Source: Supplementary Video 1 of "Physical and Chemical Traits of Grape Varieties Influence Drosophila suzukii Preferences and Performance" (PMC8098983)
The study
The authors offer female Drosophila suzukii (spotted wing drosophila, a fruit pest) berries of five grape varieties, either intact or with the surface (epicuticular) wax rubbed off. They record where the flies sit, eggs laid and adults emerging, and analyse berry skin firmness, wax structure and wax and cutin chemistry.

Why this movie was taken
It illustrates egg-laying behaviour of a female on a berry of a red grape variety. It is a close-up colour film in a single view, with no fluorescent markers; text printed on the picture is the film makers' commentary. Females have a serrated ovipositor for piercing fruit skin; in the study, eggs were counted by their visible filaments. The exact variety, the fly's strain, scale and real timing are not given; many frames are repeats.

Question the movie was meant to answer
How does a female use her legs and ovipositor on the grape surface during egg-laying behaviour?

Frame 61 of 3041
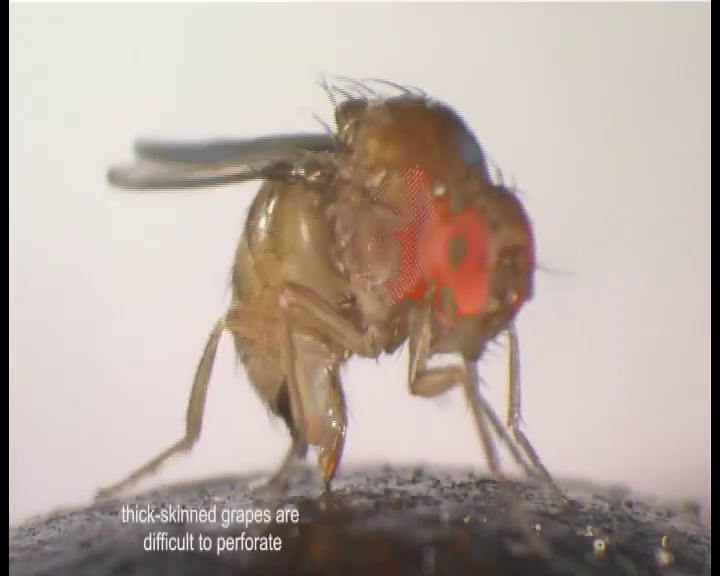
A female *Drosophila suzukii* is pressing her ovipositor against the skin of a grape, at the start of or during an attempt to pierce it. Her abdomen curls down and forward beneath her, and its tapered, amber tip meets the berry almost at a right angle. Her legs are planted wide, with the body held high above the fruit, a stance that probably gives the abdomen room to push downward and resists the recoil.

Most *Drosophila* lay in soft, rotting fruit. In this species the ovipositor is an enlarged pair of hardened, toothed valves, moved by abdominal muscles, which can cut into ripening fruit. The egg passes between the valves and is left under the skin with its respiratory filaments outside.

The berry opposes her with a waxy, cutin-rich cuticle over firm epidermal cell layers. Wax could affect both the grip of her tarsal claws and pads and the taste cues she samples, while the skin's toughness sets the force needed to pierce it; the study tests wax and firmness as barriers. The caption says thick-skinned grapes are hard to perforate, but this frame shows contact only: neither penetration nor an egg can be confirmed. The red patch spreading from her eye onto the thorax is a video artefact, not body pigment.

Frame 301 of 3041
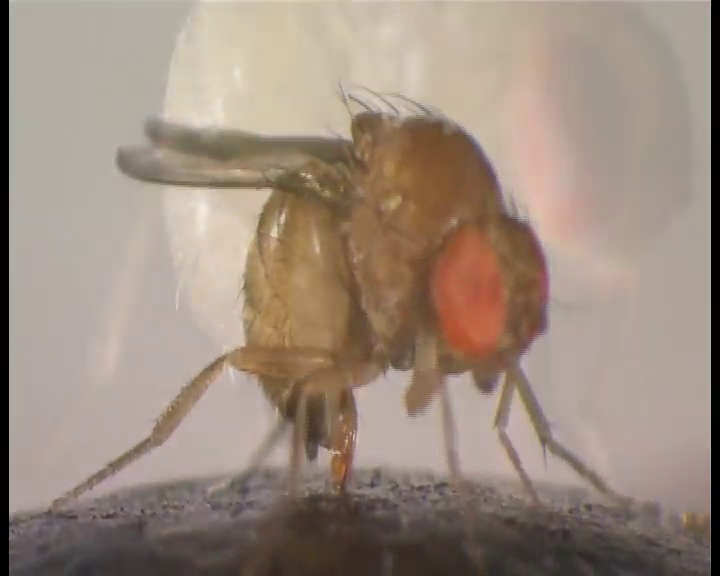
The female works her ovipositor forward over the berry and re-plants her legs around it, as if searching for a better spot and better leverage on skin that has not clearly given way. The tip touches the skin in every view but does not stay at one place. In a few small steps it shifts toward her head by roughly two thirds of its exposed length, then stays put. A foreleg meanwhile lifts and swings before its foot settles again. Her hind femur drops from steeply bent to nearly horizontal and its foot reaches further back, lowering her body slightly over the abdomen. The stance described earlier is therefore adjusted repeatedly rather than held fixed.

A wider base probably steadies her as abdominal muscles drive the toothed valves downward, and new footholds may compensate for poor grip on waxy skin. The forelegs could also be tasting the surface, since fly tarsi carry taste bristles, or simply regaining balance. The moving tip shows that the valve teeth had no firm hold at first; a slip and deliberate sampling would look alike. The ovipositor shows no clear, lasting shortening that would indicate entry, and no egg is visible. The large pale form behind her is the next shot fading in, not a second fly.

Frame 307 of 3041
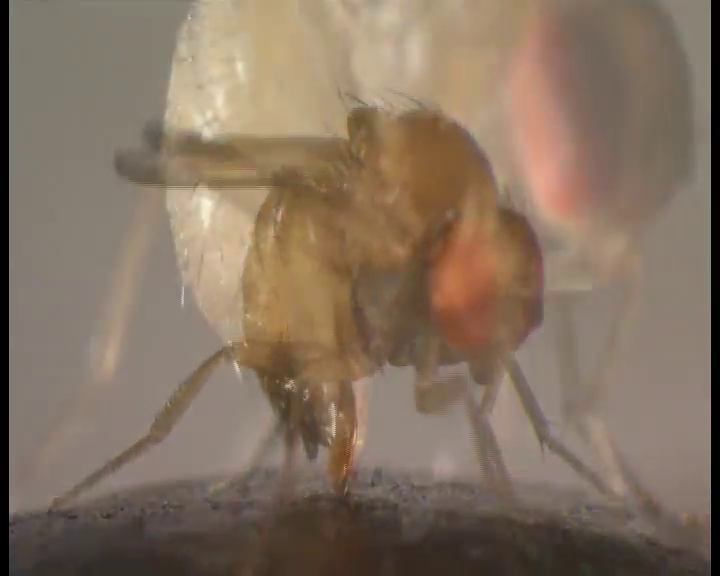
The female is still holding her ovipositor against the grape, with no visible progress into it. Its amber tip meets the skin at the same place, about the same length remains exposed, and the outstretched hind foot and leading forefoot keep their holds. One of the other front legs seems to shift inward beneath her head, perhaps another small correction of balance or grip, but the overlap of two shots makes this uncertain.

Stable feet around a fixed tip fit continued bracing, in which the legs would take up the reaction to any push from the abdomen. Muscle force cannot be seen, though, and a pause with the tip resting on the skin would look the same over so short an interval.

The apparent thinning of her thorax and eye comes from the dissolve into a closer view, not from a change in her body. That view may show a different moment or another female, so its posture cannot be read as her next move.

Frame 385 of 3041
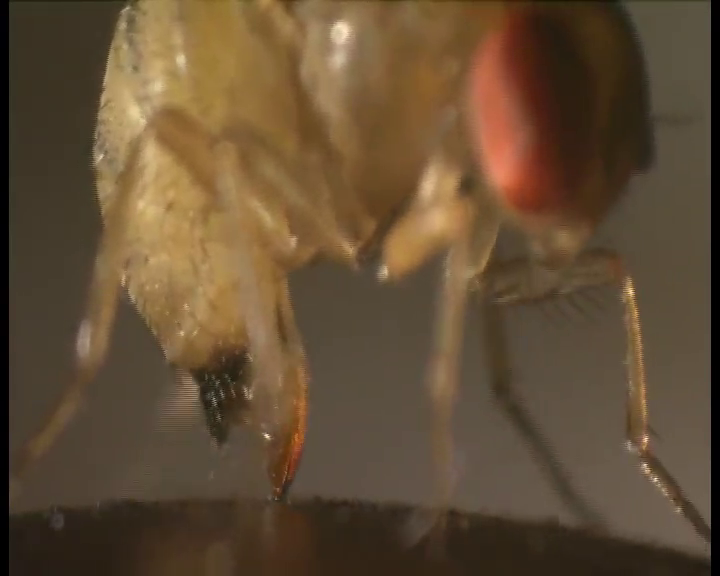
The closer view shows the female shifting her ovipositor to a second spot and then keeping it there while she reworks her footing. Early on, the tip moves back along the skin by roughly a third of its exposed length, as the nearer foreleg straightens. A slip on the waxy surface or a deliberate search for a better site would both fit.

From then on the tip stays put while her abdomen leans back over it and settles, so it acts as a pivot, perhaps because the valve teeth have caught in the cuticle. Meanwhile the far foreleg repeatedly lifts, reaches out and bends in again, and the near one refolds; the visible hind leg stays planted more steadily. The hind leg and the abdomen probably form the main brace, with the forelegs correcting balance or tasting the skin.

The valves have not visibly sunk in, so at most they have a shallow grip, and no egg is visible.

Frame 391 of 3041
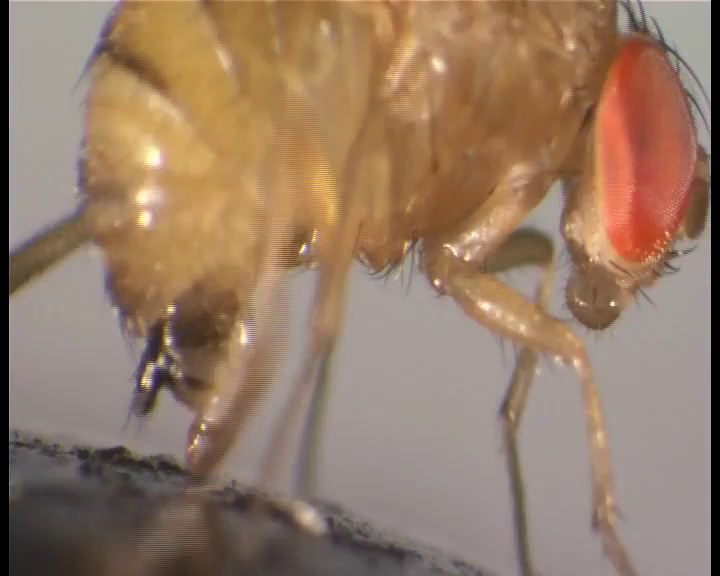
The female in this new shot also has her abdomen curled steeply down, with the end of her ovipositor at or just above the grape skin. The film has cut, so her changed posture is not a continuation of the last movement, and she may be a different fly. Her valves are swung down and away from the dark, bristly anal plates, probably lining them up for a push. A pale limb, apparently the near hind leg, crosses in front of them and hides the contact point. Its doubled outline suggests quick movement, while the nearer foreleg stays sharp and probably steady.

Her forelegs reach far down where the berry curves away, so they probably prop up her front while the abdomen works. Her proboscis is folded under the head, clear of the fruit, so any tasting now would have to come through the feet or the end of the abdomen. The sensors reported on the ovipositor tip of this species are mechanoreceptors (PMC7884846), so the valves themselves would mainly feel the skin's resistance. Neither entry nor an egg can be confirmed.

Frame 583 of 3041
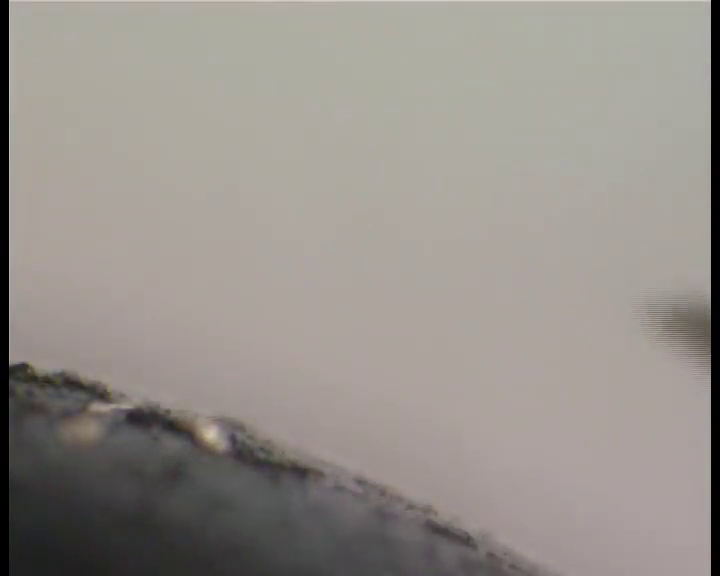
The female moves her ovipositor forward across the grape skin in steps and then leaves, so this attempt probably fails. Once her hind leg swings clear, the amber tip is plainly touching the berry. It first holds at one spot while the near hind leg swings around it, then jumps downslope by a little under half its exposed length. More small shifts follow. Measured against a pale speck on the skin, it covers about one exposed ovipositor length to reach the speck, and goes past it only as she departs.

Her body pitches forward with it. The head sinks, the near front femur swings toward horizontal, and the far foreleg lifts and reaches ahead, while the near hind leg keeps repositioning. The valve teeth probably failed to catch in the waxy, tough cuticle, although deliberate probing for a softer spot would look similar.

She then goes quickly down the berry. A hind foot still trails on the skin behind her, so she probably walks off rather than flies, and her wing tip is the last part to leave. The exposed skin shows no obvious puncture or egg filaments, and the main pale speck was there beforehand. Something shallow could be missed.

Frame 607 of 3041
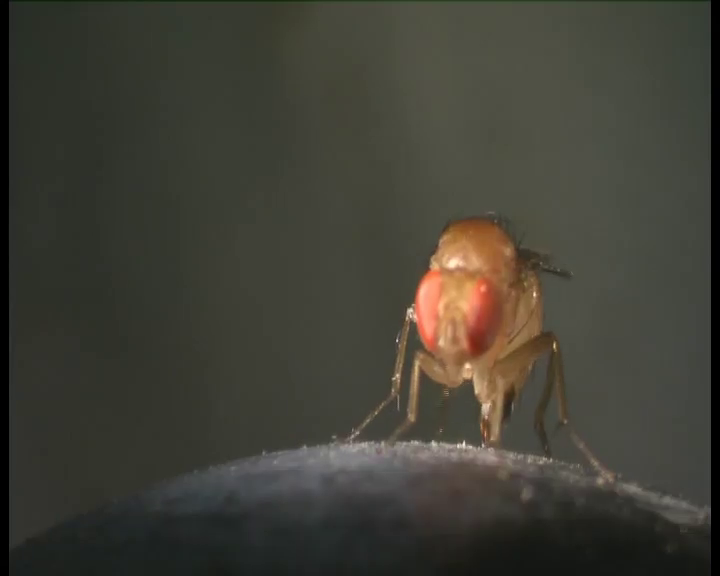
The abandoned site stays empty until the film cuts away, and the bare skin shows no new pit, seeping juice or egg filaments. That supports a failed attempt there, although a shallow scratch would not show at this resolution.

The new shot shows a female, perhaps a different one, in the piercing stance seen head-on. Her legs straddle the crown of the berry, with feet spread to both sides. Between them, a narrow column with an amber streak runs down to the skin beneath her thorax; it is probably the tip of her strongly curled abdomen with the ovipositor, partly hidden by the forelegs.

This angle adds what the side views could not: the legs brace sideways as well as fore and aft. With the tip between the feet, her body probably resists tipping while the abdomen pushes. Her feet rest on a frosted surface, probably wax bloom, which may loosen their grip. Penetration cannot be judged from one view.

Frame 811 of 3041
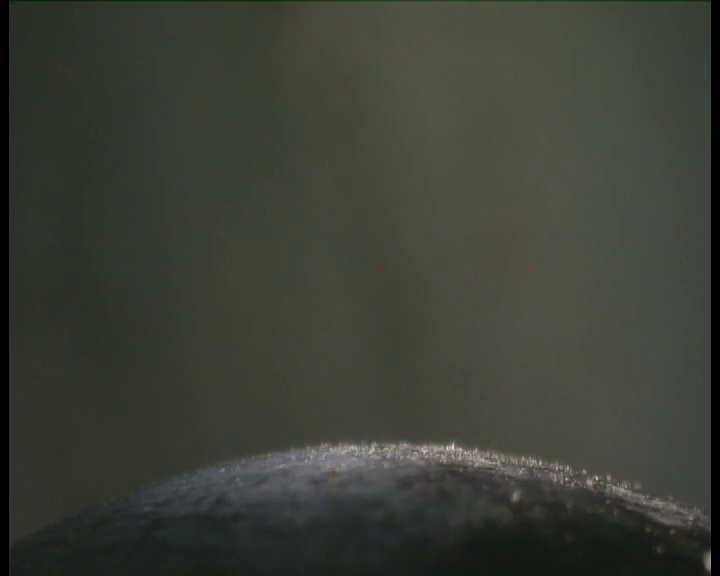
The female abandons this spot with a sudden lunge, tries again a short way off, and then is gone. At first her feet and the amber tip stay put at the berry's crown. Within a few frames she throws her whole body toward her right, and as she lands both wings are briefly spread. The ovipositor has left its first place by most of its own exposed length. This looks like a startle, a loss of footing or a short hop rather than creeping search; the film cannot say which.

She then settles into a new stance. One foreleg sweeps repeatedly beside her head while other feet take new holds, and the ovipositor, seen apart from the legs against the dark tip of her abdomen, is set down further along in small moves. Relative to a speck on the skin it ends more than its exposed length from where it began. The valves probably had no firm anchorage, though she could be sampling sites deliberately. In *D. suzukii*, brief ovipositor contacts have been interpreted as sampling and longer ones as leading into egg pushing (PMC6549446).

Her wings are held still just before she vanishes between two views, so the departure itself is not caught. The bare crown shows no distinct puncture or egg filaments, but this grazing view and the glinting bloom could hide them.

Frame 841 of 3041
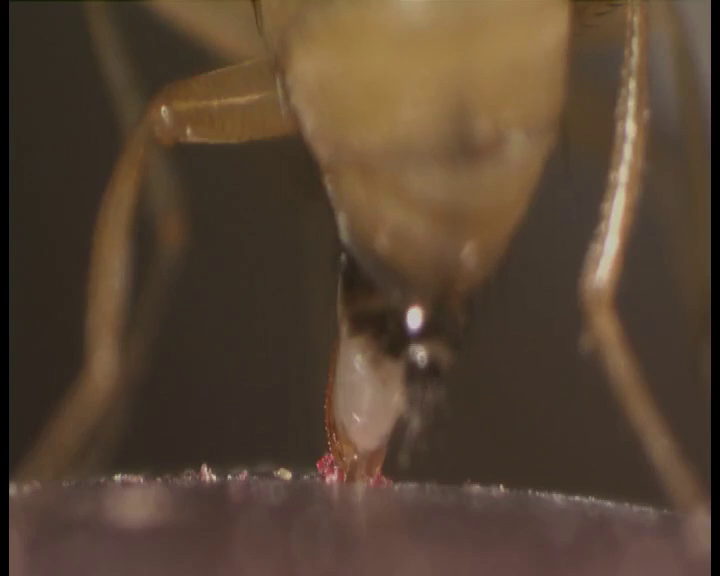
This female has probably broken through the grape skin, the first strong evidence of entry in the film. Her valves meet the berry among moist-looking red crumbs, and their tips are no longer visible. The crumbs are probably torn skin tissue. Red grapes generally hold their anthocyanins in the vacuoles of outer skin cells, so red debris suggests that the valve teeth, visible as a beaded amber edge, have cut past wax and cuticle. The berry's near edge could hide some of the tip, so depth is uncertain.

A pale, glistening bulge fills the space between the valves and the dark anal plates. It is probably soft membrane stretched as the valves swing down, but an egg entering the passage could look similar, so laying is not confirmed. Her legs straddle the site, probably keeping the abdomen upright over the cut.

The previous berry stayed bare until the cut, so this may be another female or a later attempt.

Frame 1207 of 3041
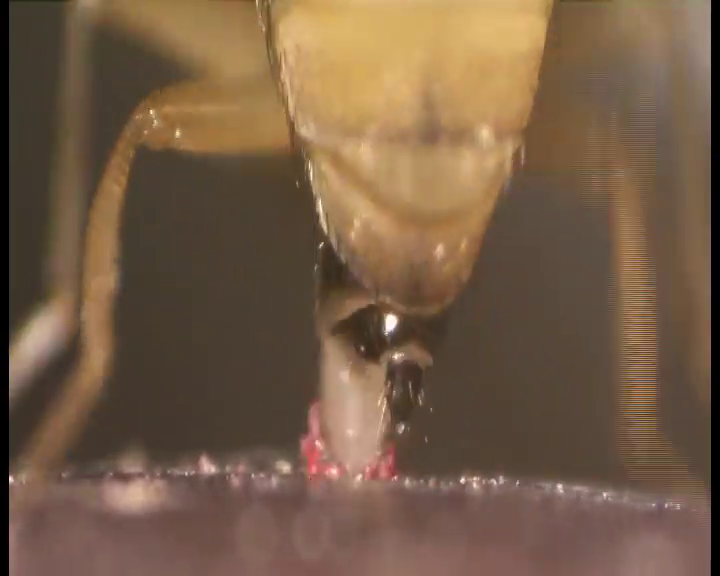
The female works her ovipositor deeper into the grape skin by twisting, with quick swings but slow progress. She swings the tip of her abdomen from one side to the other and back while the valves stay anchored at one spot: the anal plates cross over the cut, and the toothed edge turns into and out of view. In the opening stretch, before the film is speeded up, she completes about four such cycles in under 200 frames, or roughly two seconds each if the film plays at the usual 25 frames per second. This twisting probably makes the teeth saw and pry at the cuticle and epidermis rather than simply punch through.

Red debris builds from a few crumbs into a collar around the entry, and the amber valve ends disappear as the pale column comes to meet the skin. Her abdomen drops only slightly, so the valves are probably swinging further out of it. The bulge persists and lengthens as this happens, which favours stretched membrane over a passing egg.

Her hind legs keep straddling the site, one re-stepping more than the other. The caption calls this oviposition successful but tedious, and the later part is accelerated 40 times, standing for about four minutes of work at that frame rate. Single swings cannot be counted there. No egg is visible yet.

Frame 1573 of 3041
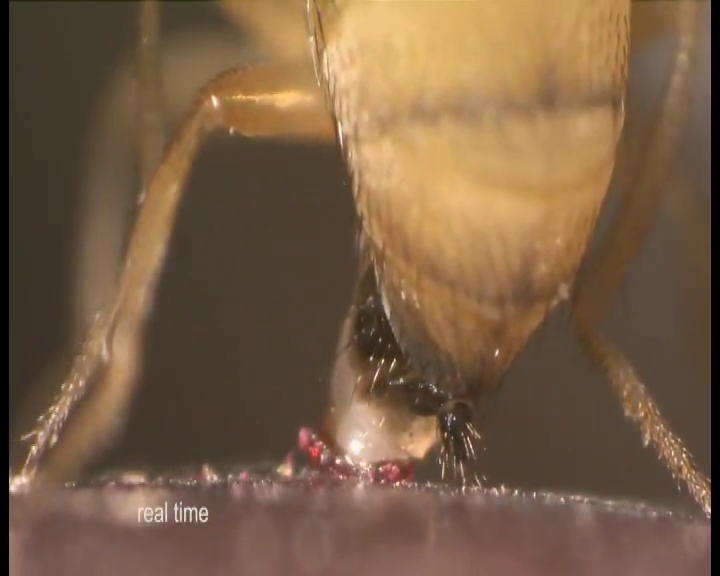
The female has driven her ovipositor deeper, and her abdomen now sinks toward the grape. The dark, bristly anal plates, which stood clear of the skin, come down until their bristles reach or nearly touch it, and the pale column above the cut shortens. Her abdomen had dropped little before, so this lowering is better evidence that the valves are going in.

Through the accelerated part she still swings her abdomen across the cut, reversing many times while the red collar stays in place. Anchored valves rotated this way probably widen the slit and shear the tough cuticle and epidermis from alternating sides. This part stands for roughly seven more minutes if the film plays at 25 frames per second. One hind leg repeatedly re-steps and ends with its foot spread outward, while the other stays more steadily planted, probably preserving her brace as the load shifts.

Once the film returns to real time, she leans to one side and stays there. At the start of this drilling a full swing took only about 50 frames; now she makes none in more than 70. The twisting has therefore probably stopped, as would suit valves that are deep enough for an egg to be passed. The glistening bulge at the cut still looks more like stretched membrane than an egg; laying remains unconfirmed.

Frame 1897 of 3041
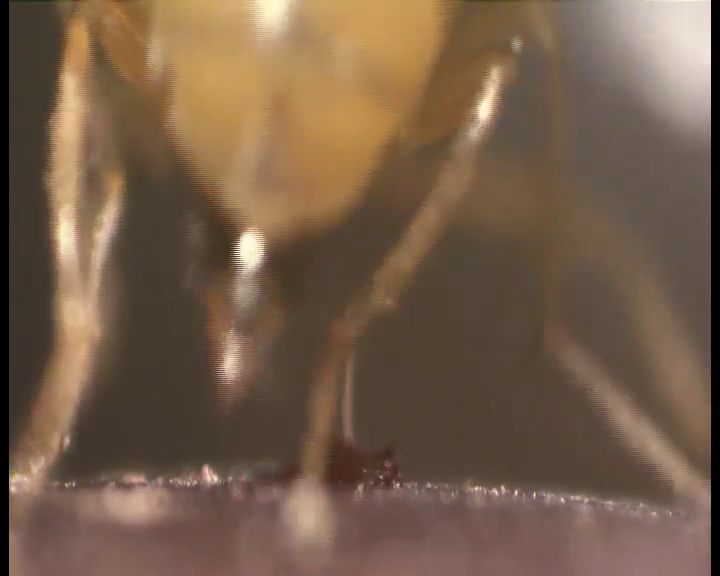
The female has withdrawn her ovipositor and has probably left an egg in the grape: a thin, pale, upright strand now stands in the red debris at the cut. As the valves lift, the strand is first drawn out between them and the cut, then parts from them and stands alone in plain view before a stepping leg crosses the site. It fits a respiratory filament, the part of a *D. suzukii* egg that stays outside the skin to supply air, although a drawn-out thread of fluid could look similar.

Before this she kept her lean without resuming the twisting, pressed her abdomen lower, and the pale column shortened, while a wet red mound rose beside it, probably juice and torn tissue displaced by the valves. She then turned and raised her abdomen over the cut, and the column narrowed as the valves began to slide out. The egg was probably passed between the buried valves during this quieter stretch, out of sight; egg pushing is reported to last longer in *D. suzukii* than in its close relative *D. biarmipes* (PMC6549446).

Release takes about a dozen frames, quick compared with the long drilling. Her valves now hang free with a reddish tinge, probably grape juice, and the hind legs leave their fixed brace, one stepping in beside the cut.

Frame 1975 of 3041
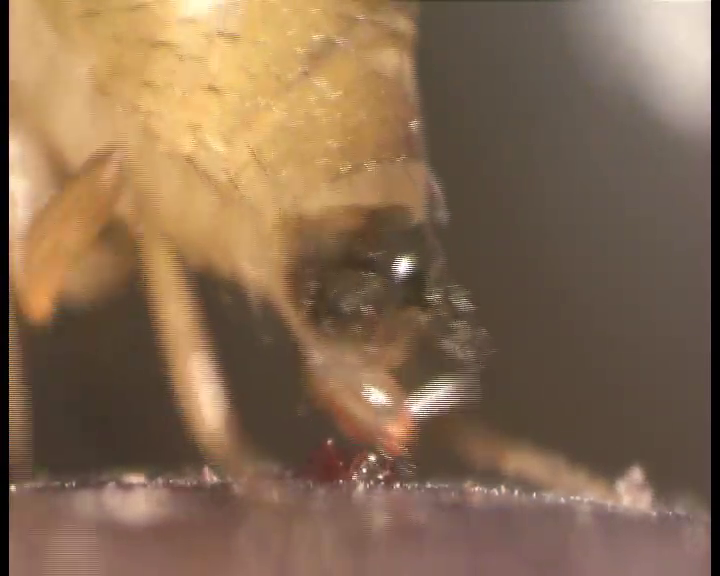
The female brings her emptied ovipositor back to the cut, and the pale strand now looks more convincingly like the egg's respiratory filament. It stays upright in the red debris while her valves hang well clear of it, and is still there as they return over it. A thread of juice would be more likely to sag or break. *D. suzukii* eggs carry two filaments, so the second may be hidden or overlapping; the buried egg itself is not visible.

She swings her abdomen over the site, rests the valve tips in the debris, then lifts them slightly. The valves do not visibly sink back in. As they lift, a strand runs from the cut to the valve tips and a bright streak continues beyond them, so the filament is probably stuck to the tips or caught between them and dragged aside.

The hind foot beside the cut moves away as her body turns. This quick contact, without renewed drilling, may check the site with sensory bristles or wipe the valves; a brief attempt at reinsertion is also possible.

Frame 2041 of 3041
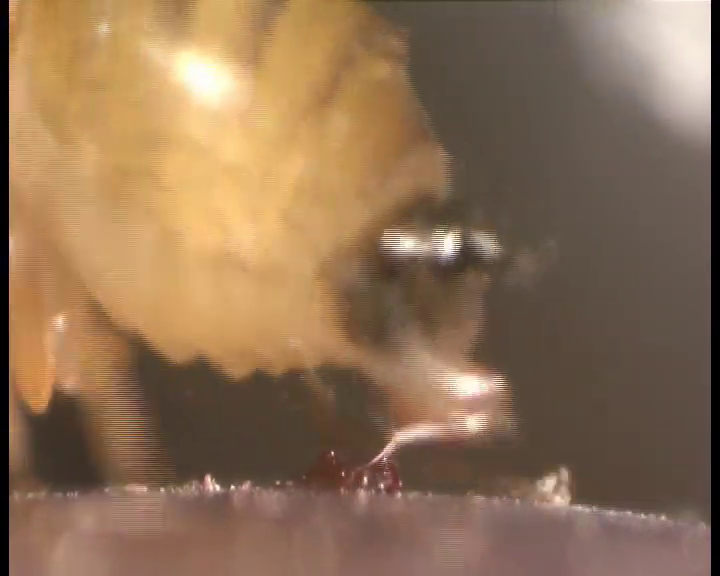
The female keeps her ovipositor tip against the egg's probable respiratory filament, bending it and then drawing it out while its base stays fixed in the cut. As the valves swing beyond the debris, the filament arches between cut and tip, then curls more tightly as they press toward the skin. When the valves lift at the end, it extends into a slanting strand that still reaches them. This supports the earlier reading of a flexible filament anchored to a buried egg, although an elastic thread of sticky secretion is not excluded.

Drying juice probably glues the filament to the valves, so the pressing may be an effort to wipe it off or tuck it down; no egg is pulled into view. The near hind leg swings in and lays its foot along the skin beside the valves, then clears again. It holds there rather than rubbing, so it probably braces the abdomen, though it could be starting to clean the valves.

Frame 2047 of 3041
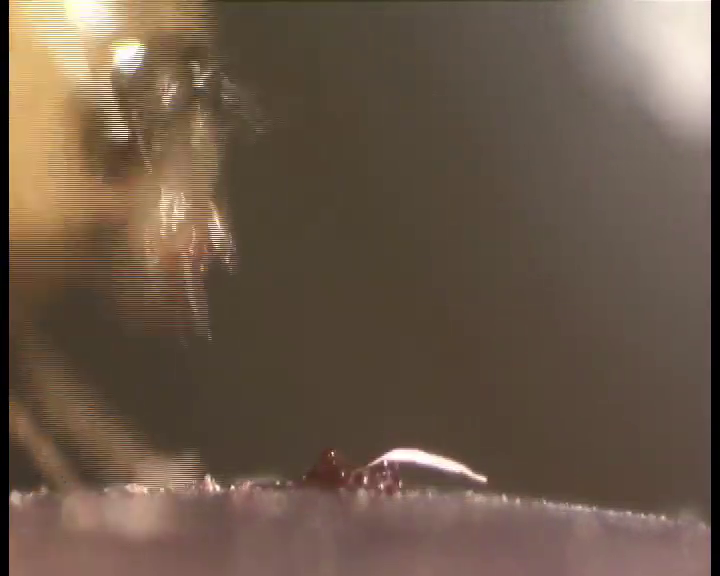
The female pulls her ovipositor away from the egg-laying site, and the strand comes free of her valves but stays rooted in the cut. She does this abruptly, within a few frames: her abdomen swings up and away, while a blurred leg still reaches the skin.

The released strand keeps its own shape, arching from the red debris and broadening before it tapers to a free end just above the wax bloom. A thread of juice or secretion would probably have snapped back, beaded or stayed on the valves, so this is the strongest evidence so far for a respiratory filament. In this species the filaments are stiff yet flexible extensions of the eggshell that hold air, and a buried egg probably anchors this one.

The valves carry a reddish tinge, probably grape juice. A thin pale streak trailing below them could be a strand of fluid, a bristle or part of a leg; a second filament torn loose is less likely but not excluded. The egg body remains hidden.

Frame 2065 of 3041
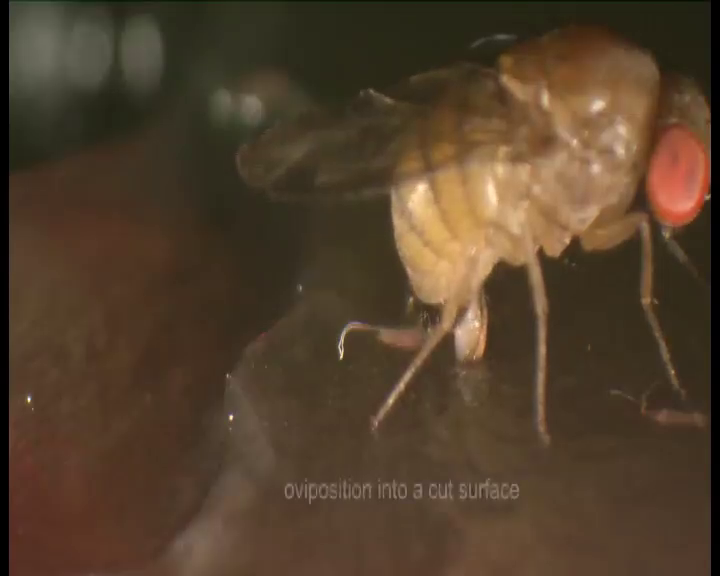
The female leaves the pierced site without touching the filament with her ovipositor again. Her abdomen swings down and away while a blurred leg sweeps past the cut. The strand keeps its arch and its root in the red debris, which fits a springy egg filament anchored beneath the skin.

The film then cuts to a female, perhaps another fly, on exposed grape flesh, captioned "oviposition into a cut surface". With wax, cuticle and epidermis removed, her valves should need far less sawing, so this works as an informal comparison with the tough skin. Her abdomen is again curled down, and a pale column with an amber edge meets the wet tissue almost vertically. The valve tips are probably in the flesh, though the column's reflection hides the depth. Her legs spread around it, so the basic brace persists without a skin to pierce.

Pinkish rods with thin, pale ends lie behind her and near her forefeet. They could be eggs with filaments stained by juice, or plant fibres. She barely moves, so laying is unconfirmed.

